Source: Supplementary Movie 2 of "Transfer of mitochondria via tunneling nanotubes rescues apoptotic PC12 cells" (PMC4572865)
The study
The authors stress cultured rat PC12 cells with UV light to induce apoptosis, grow them together with untreated PC12 cells, and study the thin membrane tubes (tunneling nanotubes, TNTs) that connect cells, including their cytoskeleton.

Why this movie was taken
It is a live look at microtubule dynamics in cells connected by a TNT. Cells transfected with EB3-mCherry were labelled with CellTracker Green (CTG, a cytoplasmic dye), treated with UV and cocultured for 24 h with untreated, unlabelled cells. Green is CTG and marks the UV-treated cell; red is EB3-mCherry, a protein that binds microtubule plus ends only while tubulin is polymerizing; overlap looks yellow to orange. The grey layer appears to be transmitted light (not stated). Single panel, time-lapse confocal imaging; the printed clock runs from 0 to 39 s over 14 frames, about 3 s apart. A cyan arrow in the first frame points at the tube near the labelled cell; its meaning is not stated. No scale bar is visible.

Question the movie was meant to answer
How does the EB3-mCherry signal behave over time in the UV-treated cell and the tube connecting it to its neighbour?

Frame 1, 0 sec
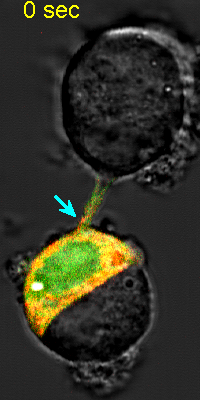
A UV-stressed PC12 cell is joined to an untreated neighbour by a membrane tube, and its cytoplasm extends into that tube: CTG is present along most of the bridge, which splits into two thin branches where it meets the neighbour. The neighbour shows no obvious CTG, so free mixing of the two cytoplasms is not evident. A second unlabelled cell lies pressed against the stressed cell's other side.

Tunneling nanotubes are typically actin-based, and only some also contain microtubules, which can serve as tracks for motor-driven cargo; in UV-treated PC12 cocultures, tubes from phosphatidylserine-exposing apoptotic cells lacked microtubules (PMC5485076). EB3 recognises the stabilising cap at growing microtubule ends and leaves as the lattice matures, so in live cells it normally forms short comets that move at a fraction of a micrometre per second. The series therefore asks whether microtubules are still polymerizing in the stressed cell and extending into the tube.

The stressed cell still has a CTG-filled nucleus that largely excludes EB3-mCherry, and no obvious fragmentation or blebbing of its labelled body, so it does not look like late apoptosis. EB3 fills the surrounding cytoplasm. A round spot beside the nucleus stands out because CTG is low there; its EB3 is no brighter than in the rest of the cytoplasm, so it could be an organelle that excludes the dye and is not good evidence of a centrosome, although near-saturated EB3 could hide a modest enrichment. EB3 also enters the tube, with an enriched patch at the base, by the arrow. That patch could be growing plus ends or locally pooled soluble EB3; one frame cannot show growth.

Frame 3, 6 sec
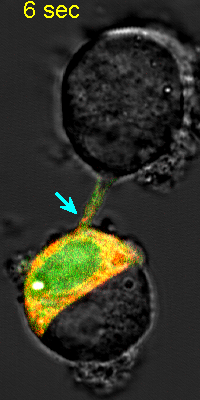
The EB3-rich patch at the tube base persists but does not clearly advance toward the neighbour. At most it looks more compact and more separate from the EB3 in the cell body, while its place along the tube is the same within the slight drift of the cells. Its persistence makes a chance noise cluster unlikely.

A typical growing plus end would probably cover about a micrometre in this time, a noticeable fraction of this short bridge. The patch is therefore not behaving like one freely running comet. It could be a slow or paused end, several ends growing through the same spot, or EB3 held on bundled microtubules, which overexpression can favour. Exchange of EB3 molecules could continue in any of these.

Fainter EB3 farther along the tube is too grainy to follow as comets. CTG still fills the bridge without obvious spread into the neighbour, so the connection is stable over these seconds. The stressed cell keeps its outline, but CTG rises by about two fifths in a pale lobe at its edge, on the side of the CTG-poor spot. Cytoplasm may be entering the lobe, or the lobe may be drifting into focus.

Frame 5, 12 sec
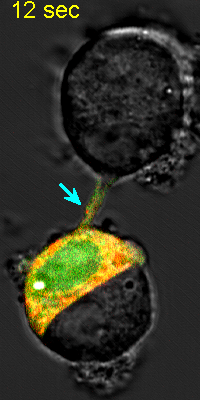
A microtubule rooted in the stressed cell is probably now lengthening into the tube with its plus end toward the untreated neighbour. The EB3-rich patch leaves the tube base and advances along the bridge, with a small step followed by a larger one, while the cell body barely drifts. The base behind it loses its bright patch, as expected when EB3 binds a fresh cap and leaves the ageing lattice.

If these PC12 cells are about 10-15 µm across, the patch covered roughly 1 µm in 6 s, within the usual range for plus-end growth. This weakens my earlier suggestion of a paused end or EB3 held on stable bundles; the arrow also moves with the patch, so it seems to mark a tracked comet. The patch has become smaller and lies at one edge of the tube, so a second end appearing there, or cargo carrying EB3, remains possible.

CTG still shows no obvious spread into the neighbour.

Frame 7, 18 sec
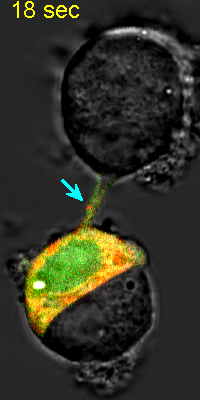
The microtubule end probably grows a little farther toward the untreated neighbour, then slows or pauses. The EB3-rich patch advances along the same edge of the tube during the first 3 s, by about half a micrometre on the cell size assumed earlier, then shows no clear progress in the next 3 s. The stressed cell barely drifts, so the step belongs to the patch itself.

Stop-and-go progress fits dynamic microtubules, whose plus ends often slow between bouts of growth, perhaps here because the tip has run up against the side of the tube. The patch is not clearly larger or brighter than at 12 s, so a single end would be enough to explain it. Because EB3 normally leaves a stalled end within seconds, its undimmed signal favours slow growth or a very brief pause, although EB3 on moving cargo is not excluded.

The continued forward step supports a microtubule extending from the stressed cell, but nothing yet shows it crossing into the neighbour.

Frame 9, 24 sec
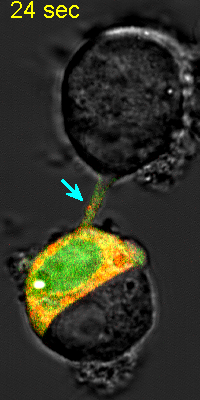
The tracked microtubule end makes no measurable headway, so the slowdown that began around 15 s has now become a pause of roughly 9 s. The EB3-rich patch keeps its place along the same edge of the tube and stays bright. The connection shifts sideways by about as much as the patch does, which leaves no clear net advance.

A truly stalled plus end should lose its EB3 within seconds, since EB3 sites on growing ends last only about 2 s in two other cell lines (PMC8606533), so the persistent signal now counts against a simple pause. Growth too slow to resolve here, new ends repeatedly arriving at one spot, or EB3 retained on a microtubule bundle or other structure would fit better. I gave too little weight to EB3 retention after the earlier advance. There is also no sign of catastrophe, which would usually strip EB3 from the end.

EB3 grains across the tube at this level are too scattered to call new comets. CTG still shows no obvious spread into the neighbour, and the stressed cell's nucleus remains intact.

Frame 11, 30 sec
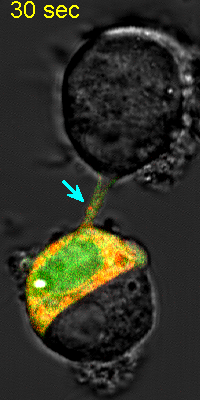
The EB3-rich site is now essentially stationary in the tube, with no net progress toward the untreated neighbour for about 15 s. It keeps its place along the same edge, and its tiny displacement matches the drift of the connection. Its core loses about a fifth of its EB3 at 27 s, then is compact and bright again at 30 s in the same spot. The arrow, which has followed this site, is absent at 27 s and back at 30 s.

A plus end that briefly stopped and lost part of its EB3 cap, then resumed growth, could give this sequence, as could a second end arriving there. CTG at the site does not fall with EB3, so the tube as a whole did not simply dim or leave focus, but a one-frame dip in such a grainy signal may still be noise. Return to one place without travel fits EB3 retained at a fixed structure, or ends repeatedly held up there, better than one steadily elongating microtubule. The earlier advance still suggests polymerization into the tube, but only for a short bout.

CTG continues to fill the bridge without obvious spread into the neighbour.

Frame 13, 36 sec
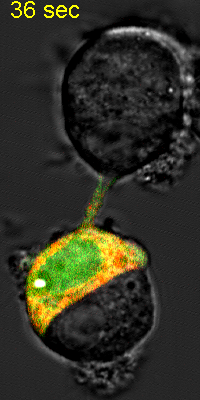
The EB3-rich site in the tube still makes no net progress toward the untreated neighbour, so the stall has now lasted about 21 s. EB3 stays bright at the same place along the tube edge at 33 s, then shrinks to a smaller core at 36 s, with a tiny fleck just ahead of it.

Shrinkage could mean that a plus end is losing its cap as growth stops, and the fleck could be a short renewed extension. Neither is secure, because the drop is in a single frame, is no deeper than the dip at 27 s that reversed, and the fleck is no larger than the surrounding grain. The arrow is absent at 36 s as it was at 27 s, so it seems to be shown only when the site is bright; its absence does not by itself mean the site is lost.

The long dwell still favours EB3 retained there, or ends repeatedly arriving, over continuous elongation. CTG still fills the bridge without obvious spread into the neighbour.

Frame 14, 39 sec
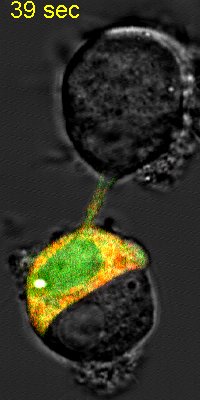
The EB3-rich site in the tube has now lost its compact core, so the plus end or ends there have probably stopped growing and shed their caps. Only scattered EB3 grains remain around that level, more toward the middle of the tube, and no bright patch has appeared nearer the untreated neighbour, as would be expected if the end had resumed its run.

EB3 at the spot has fallen to about half its level at 33 s, well below the dip at 27 s. The loss follows the shrinkage at 36 s, which makes that drop more likely to be real and weakens my preference for EB3 held on a fixed, stable structure. Repeated short growth at one spot, then arrest or catastrophe, fits better. CTG at the spot does not fall, so a general loss of focus is less likely, although a small structure could still have slipped out of the plane, and the series ends before any recovery could show.

Overall, the movie supports a short bout of polymerization from the stressed cell into the tube, then a long dwell, but not a microtubule reaching the neighbour. CTG shows no obvious spread into the neighbour. CTG in the pale lobe at the stressed cell's edge has risen about 2.5-fold since the start inside an outline that has not moved, so cytoplasm has entered an existing lobe or the lobe has come into focus.

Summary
A UV-stressed PC12 cell extends its cytoplasm into a membrane bridge to an untreated neighbour, and its microtubules probably grow briefly into that bridge. EB3 binds the fresh cap of a growing plus end, so a moving EB3 patch reports polymerization. At 0-6 s an EB3-rich patch sits at the tube base without clear advance. Between about 6 and 15 s it moves toward the neighbour, covering roughly 1-1.5 µm if the cells are 10-15 µm across, while the cell body barely drifts. That is 0.1-0.2 µm/s, between the EB3 comet speeds of adult neurons (about 0.08 µm/s, PMC12876149) and a cancer line (about 0.33 µm/s, PMC8606533). From about 15 to 36 s it dwells at one edge of the tube, dimming at 27 s, recovering at 30 s and shrinking at 36 s. By 39 s its compact core is gone while CTG there is not reduced, which would fit arrest or catastrophe, although loss of a small structure from focus is possible. CTG fills the bridge without obvious spread into the neighbour, and the stressed cell keeps an intact nucleus.

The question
The movie answers this partly. EB3-mCherry fills the stressed cell's cytoplasm and enters the tube, where one enriched site moves from the base about two fifths of the way toward the neighbour (0, 12 and 15 s), dwells (24 and 30 s) and loses its core (39 s). The advance supports polymerization from the stressed cell into the tube. The long dwell is less typical of a plus-end comet, so EB3 retained on a bundle, repeated short growth or EB3-bearing cargo remain possible. Grainy signal and 3 s sampling prevent secure tracking of any other end. No frame shows EB3 crossing into the neighbour, and without a non-stressed control the movie cannot attribute the behaviour to UV.

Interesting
The EB3 site stalls at one tube edge for about 21 s. The tube's narrowest stretch by CTG lies nearer the base and was already passed, so a simple constriction is a poor explanation; actin or the tube wall might hold the tip. The dwell is fairly secure, its cause a guess. Faster imaging with labelled tubulin and actin, plus low-dose nocodazole, would separate stalled growth from retention.

The bridge splits into two branches at the neighbour, and CTG stops there. At roughly a micrometre across, it is also much broader than the 50-200 nm usually given for tunneling nanotubes (PMC5485076). This could mean two adhering processes, or a closed or restrictive contact; CTG retained on proteins could also explain the lack of spread. I am confident of the fork, unsure of closure. Electron tomography, and photobleaching in the bridge with a freely diffusible dye, would test it.

A pale lobe at the stressed cell's edge gains about 2.5 times its starting CTG between 0 and 39 s, with a smaller rise in EB3. Its outline in transmitted light does not move outward, so a newly growing bleb is unlikely; cytoplasm entering an existing lobe, or a focus shift, fits better. The rise is secure, its cause is not. Z-stacks with a membrane marker, annexin V and ROCK inhibition would test it.

